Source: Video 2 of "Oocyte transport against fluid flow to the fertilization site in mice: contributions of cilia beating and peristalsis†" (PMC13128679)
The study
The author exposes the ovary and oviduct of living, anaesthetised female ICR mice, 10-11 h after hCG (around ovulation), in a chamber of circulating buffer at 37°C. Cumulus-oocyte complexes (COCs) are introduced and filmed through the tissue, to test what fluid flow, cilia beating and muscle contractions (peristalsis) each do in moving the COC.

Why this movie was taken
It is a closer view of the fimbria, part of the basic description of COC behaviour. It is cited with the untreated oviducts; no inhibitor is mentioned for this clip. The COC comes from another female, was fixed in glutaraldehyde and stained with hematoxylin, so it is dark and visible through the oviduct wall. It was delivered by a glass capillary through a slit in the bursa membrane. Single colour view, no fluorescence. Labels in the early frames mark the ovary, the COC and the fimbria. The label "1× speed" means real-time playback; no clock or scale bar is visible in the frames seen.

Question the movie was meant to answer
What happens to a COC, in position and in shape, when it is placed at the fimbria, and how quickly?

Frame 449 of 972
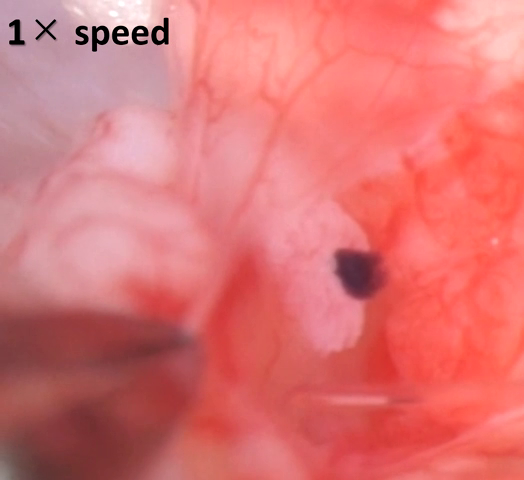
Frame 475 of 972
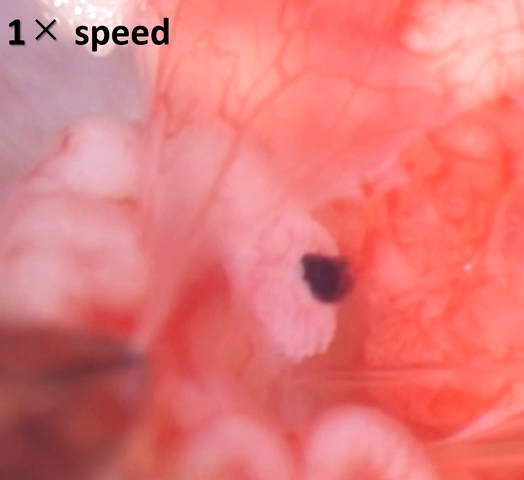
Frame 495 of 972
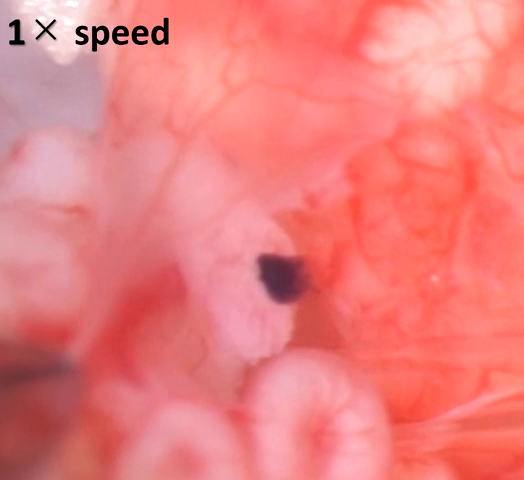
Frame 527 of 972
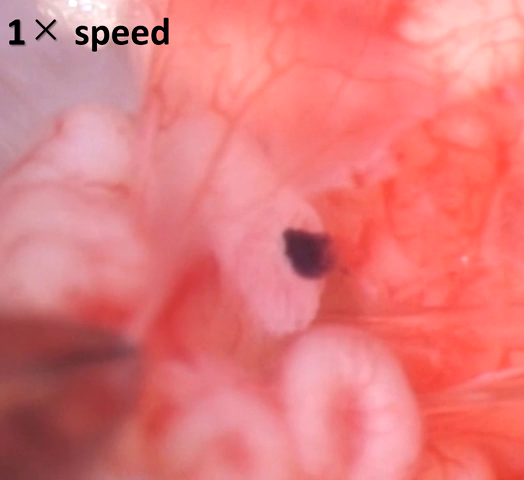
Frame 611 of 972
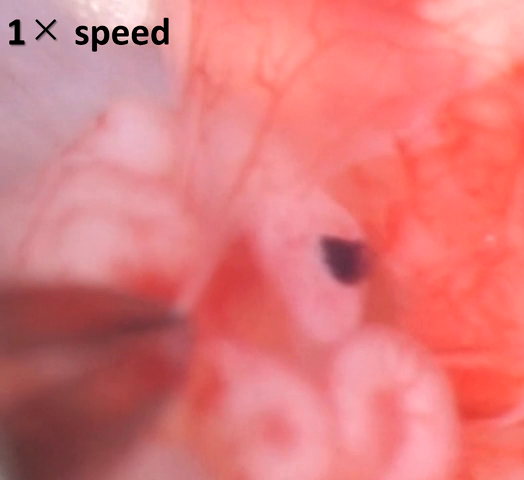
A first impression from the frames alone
The fimbria itself may reshape round the COC: an edge-on lip becomes an oval, ridged disc with the COC in its middle. Frames: early on the fimbria looks like a narrow lip with the COC hanging over its edge. By 819-891 it looks like a wider oval face with ridges radiating round the COC, and a broad strip of rim now lies on the ovarian side. The frilled tip keeps a similar place relative to the instrument tip. The COC does move inward, but part of the apparent intake may be the rim spreading, everting or turning. Inference: cilia pulling on a firmly held COC would pull the flexible flap towards and around it by reaction, so the fimbria may partly crawl over its cargo. Muscle in the flap, or tension from the instrument, could do the same.

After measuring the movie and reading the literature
The egg mass moves in; the rim stays
In one filmed pickup, the funnel of a mouse oviduct seems to open around an egg mass, but tracking suggests that most of the change is the egg mass sliding inward and uncovering a rim that was already there.

The tests that would settle this could not be run: the paper's movies contain no fimbria filmed without cargo, from a second angle or with muscle relaxed. What follows concerns one pickup in one animal.

A dark egg mass first hangs over the edge of the fimbria and ends within an oval, folded face. That change is real. The question is which part moved. I aligned the frames to the blood vessels of the mesosalpinx; 238 of 386 passed. The gap between the ovarian rim and the egg mass rose in all 8 time bins, from 4 to 37 pixels. From frames 440-464 to 870-900 the egg mass moved in by 28 pixels while the rim stayed at 345±4. Widths above and below the egg mass were flat, 115 to 117 and 83 to 84 pixels. A synthetic 15% stretch was detected, so a large widening should have shown.

Some numbers point the other way. From the earliest bin, 225-250, the rim goes out by 7 pixels while the egg mass goes in by 25, and the lower width grows from 75 to 84, although the flap then hung differently. At the height of the egg mass the outline widens by up to about 10%, but the early rim is hidden there. Width measured along the egg mass itself rises from 98 to 111 while it climbs a tapering flap.

Much of the "new" shape was present before. Before contact the flap is already broad and convex. Frills show at its tip at frame 447, and ridge contrast below the egg mass has no steady time trend. The one other film with a pickup, Video 1, shows a notch with no opening disc by frame 401, but intake is then unfinished and the rest is hidden.

The best reading is ordinary intake, at about 80%: the egg mass slides into the opening, becomes covered by tissue and uncovers existing rim. A slow turn of the flap is the main rival. The movement is seen; its cause is not tested here. The paper reports the intake, cites this film, and finds that pickup survives muscle block but not cilia block. The text I read does not discuss the fimbria's shape. A small outward bulge remains possible, from recoil, ciliary reaction or viewing angle. Six searches found no report of the fimbria crawling over its cargo, and this film gives little reason to propose it.

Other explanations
Rivals for the main event:
(a) The fimbria spreads or crawls over the COC: about 5%. For: width along the COC row rises 98 to 111 px. Against: no steady outward rim movement, and the COC moves against the vessels.
(b) The flap turns, or instrument tension and sway change the view: about 15%. For: tip position varies by about 20 px between bins or more and fixed-row widths by 5-9 px. Against: the rim-to-COC gap rises steadily through that sway. One view cannot exclude a slow turn.
Possible additions to the best explanation:
(c) A small true bulge or recoil of the rim, of any cause: about 25%. For: widths at y265-285 and the 225-240 baseline. Against: rim hidden early, scatter ±4 to ±10 px.
(d) Focus making ridges look newer: plausible; correlation with sharpness is only 0.41.
(e) Muscle in the flap: not required for pickup, since it persists under nicardipine, but its role in flap shape is untested.

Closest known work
Nearest, opened: PMC13128679 (source). Same movie, same intake, attributed to cilia. It says nothing about rim shape. What is left as new is only a measurement: in this one pickup the rim moves little compared with the COC.
PMC4933398 (opened at matched passages only): states that human fimbriae must move to the ovulation site to catch the oocyte; that is movement toward the ovary, not a flap reshaping round a COC.
PMC4538602 (not opened; abstract opening seen): in vivo cilia mapping in the mouse oviduct; no COC pickup in that passage.
Rabbit and rat muscle-inhibition studies (source refs 9-11) are known only through the source text. Six searches were made; none returned a paper on the fimbria wrapping or crawling over a COC. Older oviduct literature is poorly covered by this collection.

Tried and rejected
SIFT registration was unavailable; replaced by vessel-patch matching with a robust similarity fit.
Tip-referenced perpendicular widths rejected for rim growth: they include the COC overhang and tip sway, and the tip is often hidden.
Width just below the COC (77 to 102 px) would favour widening but was rejected: the row climbs the tapering flap as the visible COC shrinks.
Exact pre-contact width rejected: the capillary lies over the flap and the fit is weaker (22-23 of 38-41 points).

